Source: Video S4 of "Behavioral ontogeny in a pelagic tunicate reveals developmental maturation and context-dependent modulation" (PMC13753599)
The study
The authors film freely behaving larvae, juveniles and adults, track body points with DeepLabCut, and compare swimming, posture and use of the arena between stages, and between adults inside and outside the house. The house is an extracellular structure secreted by the trunk epithelium and used for filter feeding.

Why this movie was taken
It is the example of the adult in-house condition. A wild-derived adult (day 5, sex not determined) is in a circular agarose arena, 10 mm wide and 3 mm deep, filled with filtered sea water. Synechococcus cyanobacteria were added to mark the house. There is no fluorescent label. Infrared (850 nm) dark-field lighting and a monochrome camera were used; the frames show dark objects on a light ground, so contrast may be inverted. Single panel. Recording was at 30 frames/s; playback speed is not stated and only about one frame in ten is distinct. No printed clock or scale bar.

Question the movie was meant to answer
How does an adult in its house move its trunk and tail, and how does its position in the arena change over time?

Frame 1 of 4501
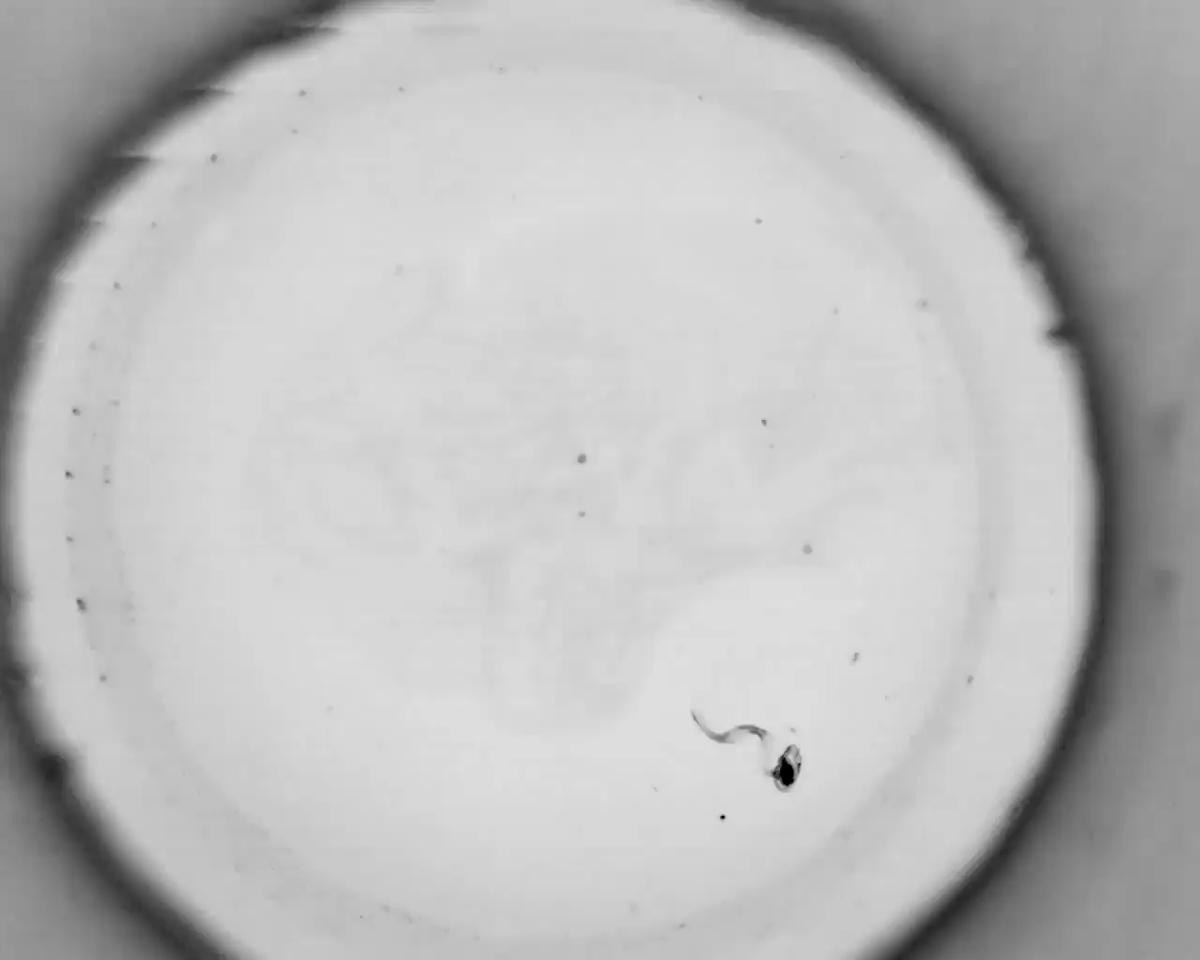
An adult *Oikopleura* is a muscular tail working as a pump for a compact trunk, inside a filter house secreted by the trunk epithelium. From other work, the notochord stiffens the tail, and a row of large, flat muscle cells on each side bends it under motor neuron control. In the house, travelling waves of bending draw water through the inlet filters and the tail chamber and push it into the food-concentrating filter. The pharynx then takes up the trapped particles through a mucous net, and the outflow can slowly propel house and animal. The movie asks how tail beating inside this structure relates to trunk movement and to travel across the arena.

Here the tail holds an S-shaped curve with opposite bends along its length, so muscle on the two sides is probably active at different levels, as expected for a wave passing along it. One frame cannot show its direction or frequency, or separate beating from a held posture. The trunk's dense core is probably food-filled gut, perhaps with gonad, within translucent tissue. The animal lies between the arena's centre and wall. The house membranes are transparent, but the cloudy texture toward the centre stops at a rounded edge and leaves a clear, dome-shaped zone around the animal. That texture is probably the suspended *Synechococcus*, kept out by the house wall or by water already filtered.

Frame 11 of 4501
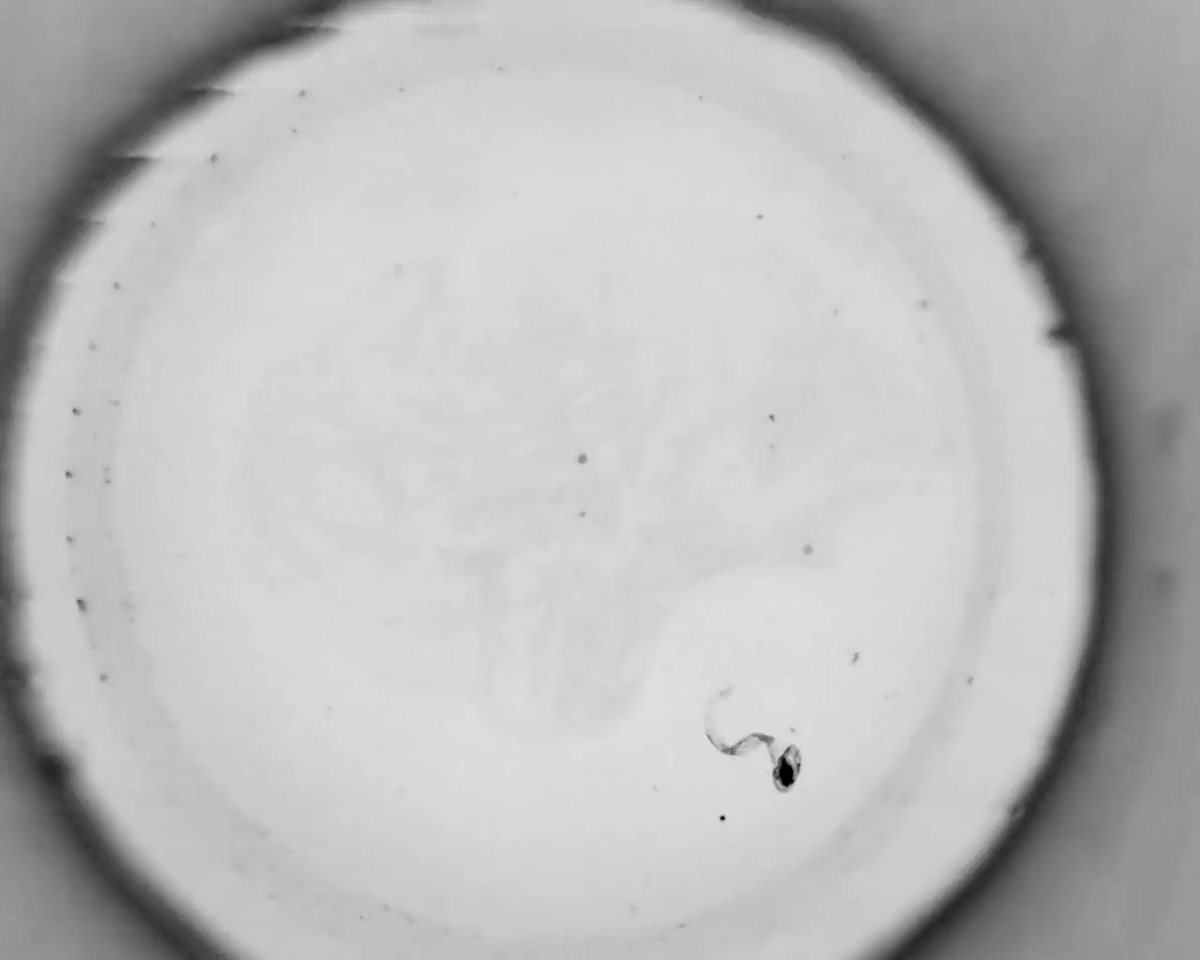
The tail is actively bending while the trunk stays in place, so frame 1's curve was not simply a held posture. Nearest the trunk, the tail has changed angle; farther out, the bends have shifted and deepened, and the distal part now curls back in a hook. This redistribution of curvature fits muscle on the two sides contracting and relaxing at different levels along the notochord. The distal tail looks faint, perhaps because this flat organ is twisting or moving fast, so its exact shape is less certain.

The trunk keeps its position and orientation, so this movement produces no visible travel. In its house, the animal is probably braced against the surrounding structure, so that tail work moves water rather than the body. A speck toward the arena centre drifts slightly, but those nearest the animal stay put, so pumping is not demonstrated. Two distinct postures cannot give the wave's direction or beat rate.

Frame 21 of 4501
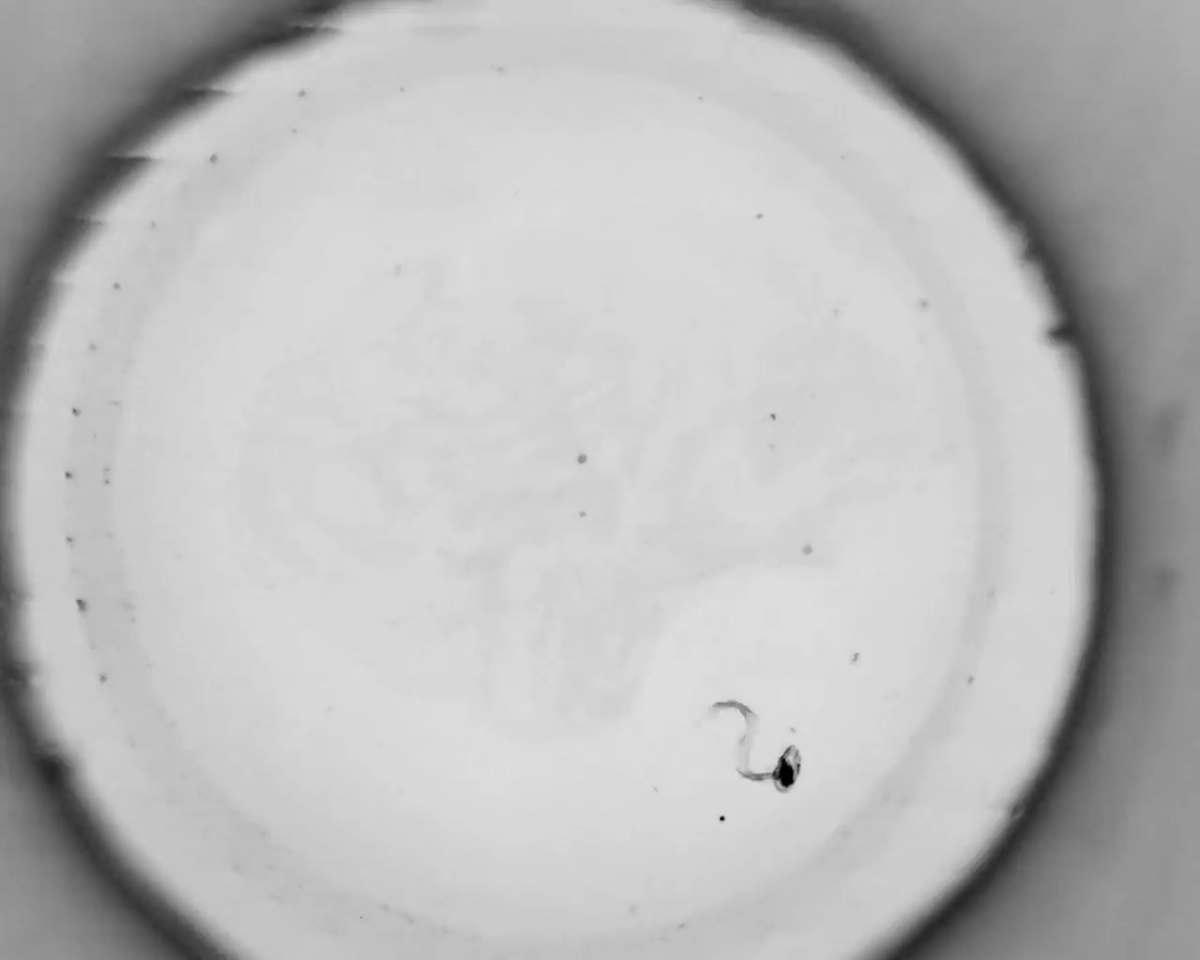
The tail has reversed its bending pattern, the clearest sign so far that its two muscle rows are alternating. Near the trunk, the arch seen earlier has given way to a sharp bend in the opposite direction. Farther out, the former hook has been replaced by an opposite curl. The row contracting at each level has therefore probably swapped, with the notochord turning that shortening into bending. About half a cycle of a travelling wave would explain this, but so would a simple side-to-side reversal. Without intermediate postures, direction and beat rate remain unknown.

The trunk again keeps its place and heading while the tail base swings through a large angle. This strengthens the idea that it is held against the house, although the house's attachments are not visible. The specks closest to the animal also stay put, so they are probably outside any strong flow or stuck to a surface; they do not reveal whether water is moving through the filters.

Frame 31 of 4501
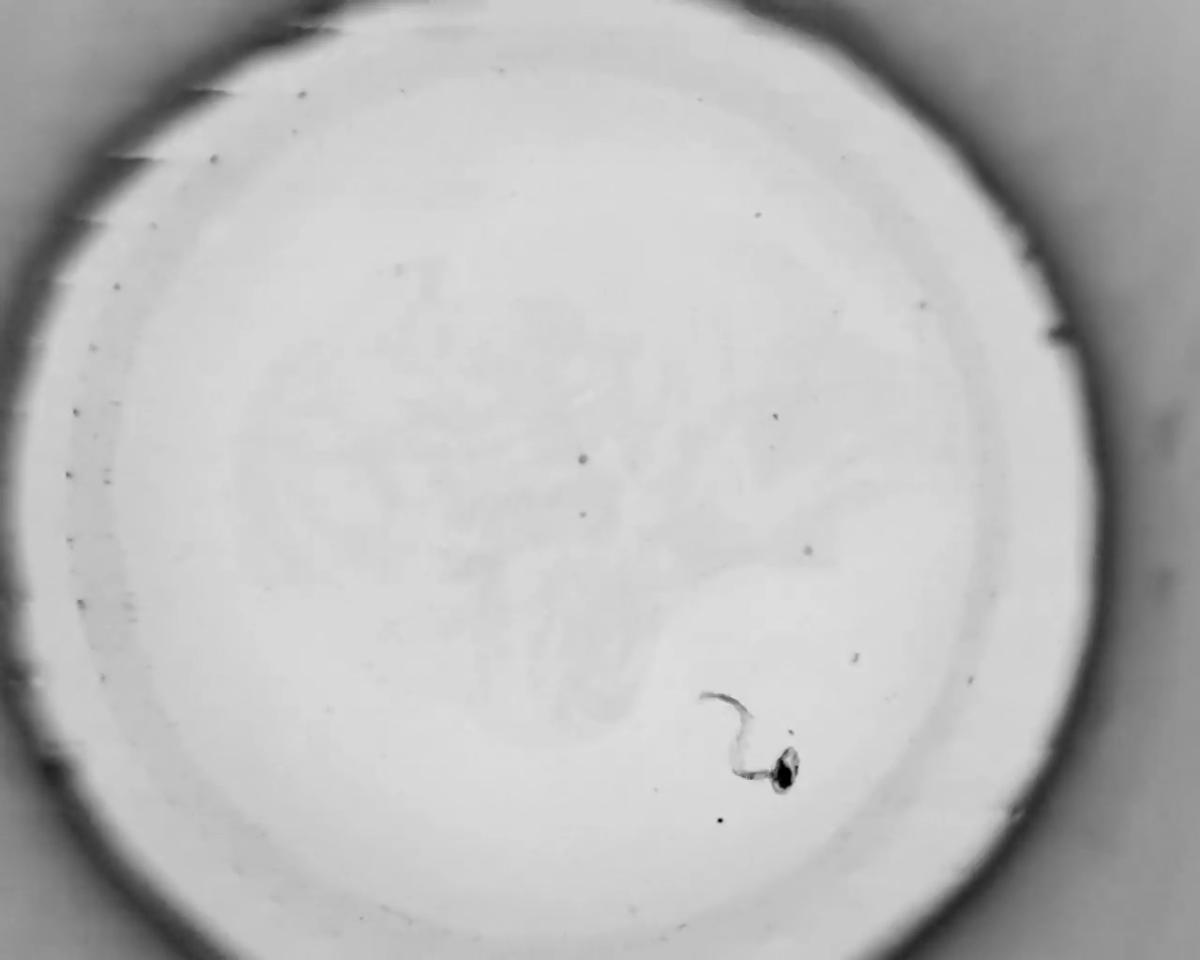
The tail muscles are driving a repeating beat. Within this interval the tail flips to the opposite bend, rising from its base into an arch with the distal part curled the other way, then returns to nearly its starting S. That makes at least one full cycle, with the two muscle rows probably alternating at each level. Whole cycles may have passed between the sampled postures, so the true rate could be higher, and the direction of the wave remains open. The return is not exact: the distal part is now more extended and less curled, so the tail is probably at a slightly different phase.

The trunk keeps its heading but shifts very slightly toward the tail side. The speck beside it and the dark one below shift similarly, while those farther off do not. I should therefore revise the earlier reading of stationary specks: these two may be attached to the house and travelling with it, though so small a shift is only suggestive.

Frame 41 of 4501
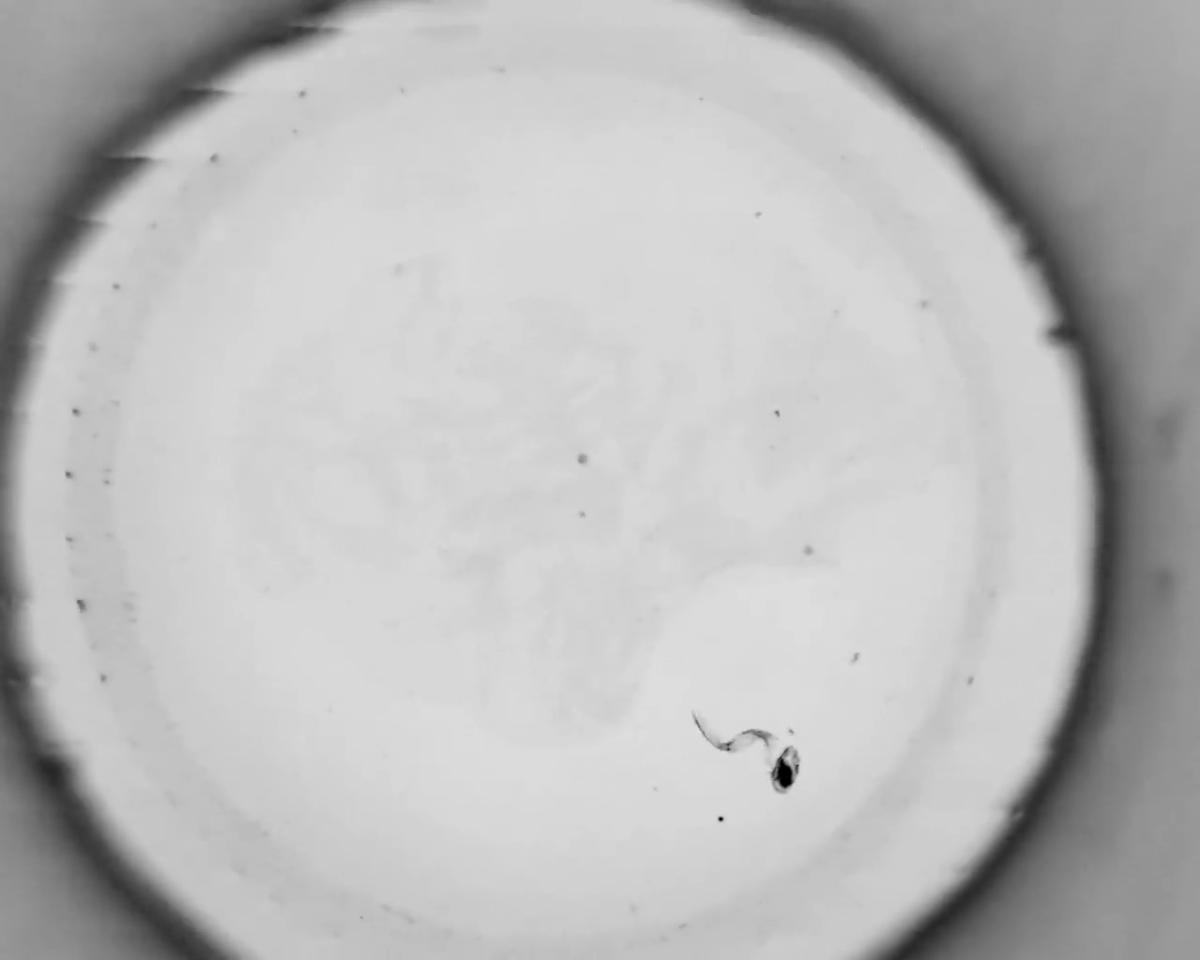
The tail muscles have driven another reversal, so the beat seen earlier is continuing. Near the trunk, the bend has flipped: the tail base now rises steeply into an arch, then dips, and the tip turns up where it previously curled over. Both postures carry two opposite bends at once, so at any moment the muscle rows are probably active on opposite sides in the proximal and distal tail, and these sides have now swapped. That fits an undulatory pumping stroke better than a whole-tail flick to one side, but without intermediate postures a travelling wave and an in-place reversal still look alike.

The tail also looks shorter and its base fainter, probably because this flat organ is twisting or partly bending out of the viewing plane. The trunk keeps its place and heading through the large swing at its base, as expected if the house braces it. The two nearby specks barely move, so their attachment to the house is not tested here.

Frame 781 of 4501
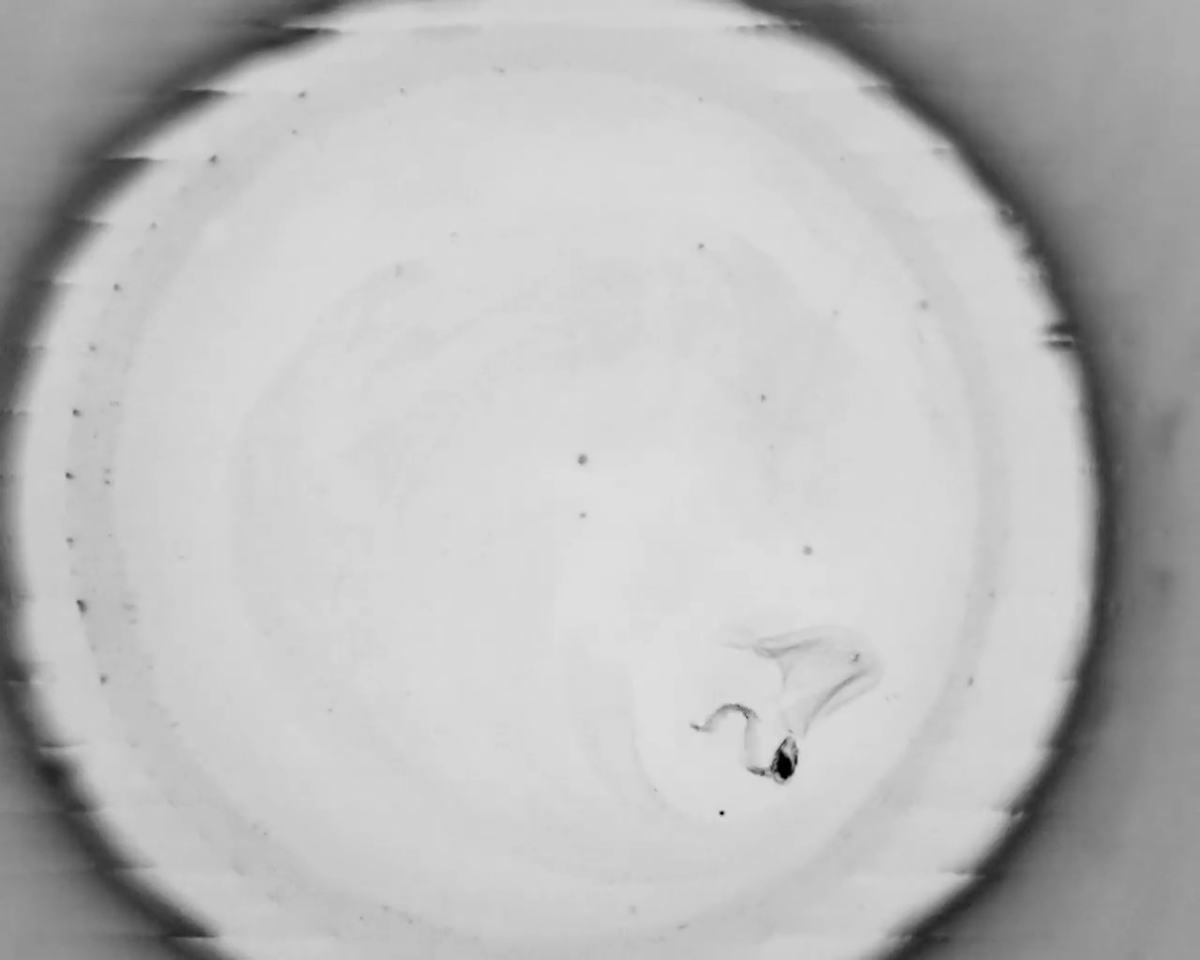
The house is now filtering, and both ends of that process have become visible. First, a rounded plume of clear water grew out of the clear zone around the animal toward the arena centre, beginning soon after the previous note and pushing into the suspension. This is probably water stripped of *Synechococcus* leaving by the exit port, and so the first direct sign that the tail is pumping. The patchy texture was then stirred into curved streaks around the house. From about frame 550, trapped cells made the food-concentrating filter itself visible. Two curved, wing-like lobes, joined near the midline, extend from the trunk's translucent end, opposite its dense core. This fits the paired filter known to connect to the mouth, and makes the translucent end probably the mouth end. Ingestion itself is not visible.

The tail mostly alternates between opposite S-bends, but shortly before this point it stopped once, lying in one smooth curve, and then resumed. The trunk has crept toward the lobes by about a seventh of its length, with heading nearly unchanged. The dark speck below it moved the same way, while the speck now within one lobe hardly moved. The trunk side of the house has thus probably drawn closer to the lobes, rather than the whole house travelling.

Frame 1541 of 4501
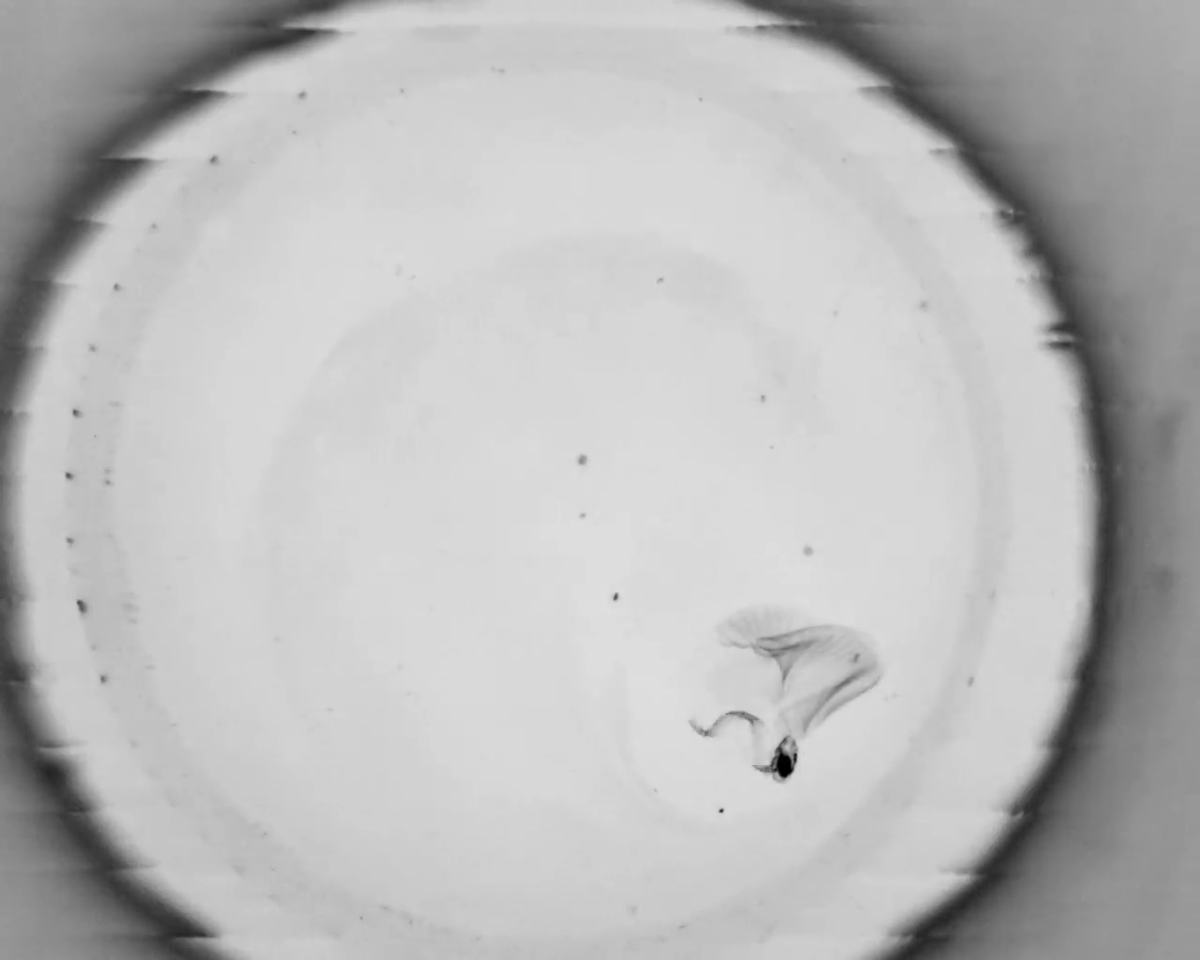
The gut has expelled a faecal pellet, and the tail pump has begun to stop at intervals while the filter loads. A compact dark particle appeared against the mouth-facing half of the trunk near frame 849, without passing through the surrounding water, and lodged between tail and filter. Near frame 1241 it was swept more than a trunk length between compared frames and out of the house toward the arena centre, the way the clear plume left, so probably through the exit port. It then slowed and settled. From other work, dense pellets of this species tend to be expelled from the house (PMC5576645).

*Synechococcus* builds up faster than it is removed. Both lobes are much denser, a fan-shaped part farthest from the trunk now shows radiating ribs, and fine parallel lines cross the outer curve, perhaps the ridged channels known to guide particles toward the mouth. A rounded patch between tail and filter is also faintly visible, so another house surface is loading.

S-bends still dominate, but the tail stopped briefly five times, four of them about 170 to 190 frames after the stop before. Each time it lay in one smooth curve and the lobes narrowed, then refilled once beating resumed. Tail pressure therefore probably holds the mesh open. The trunk and its heading have stayed nearly fixed.

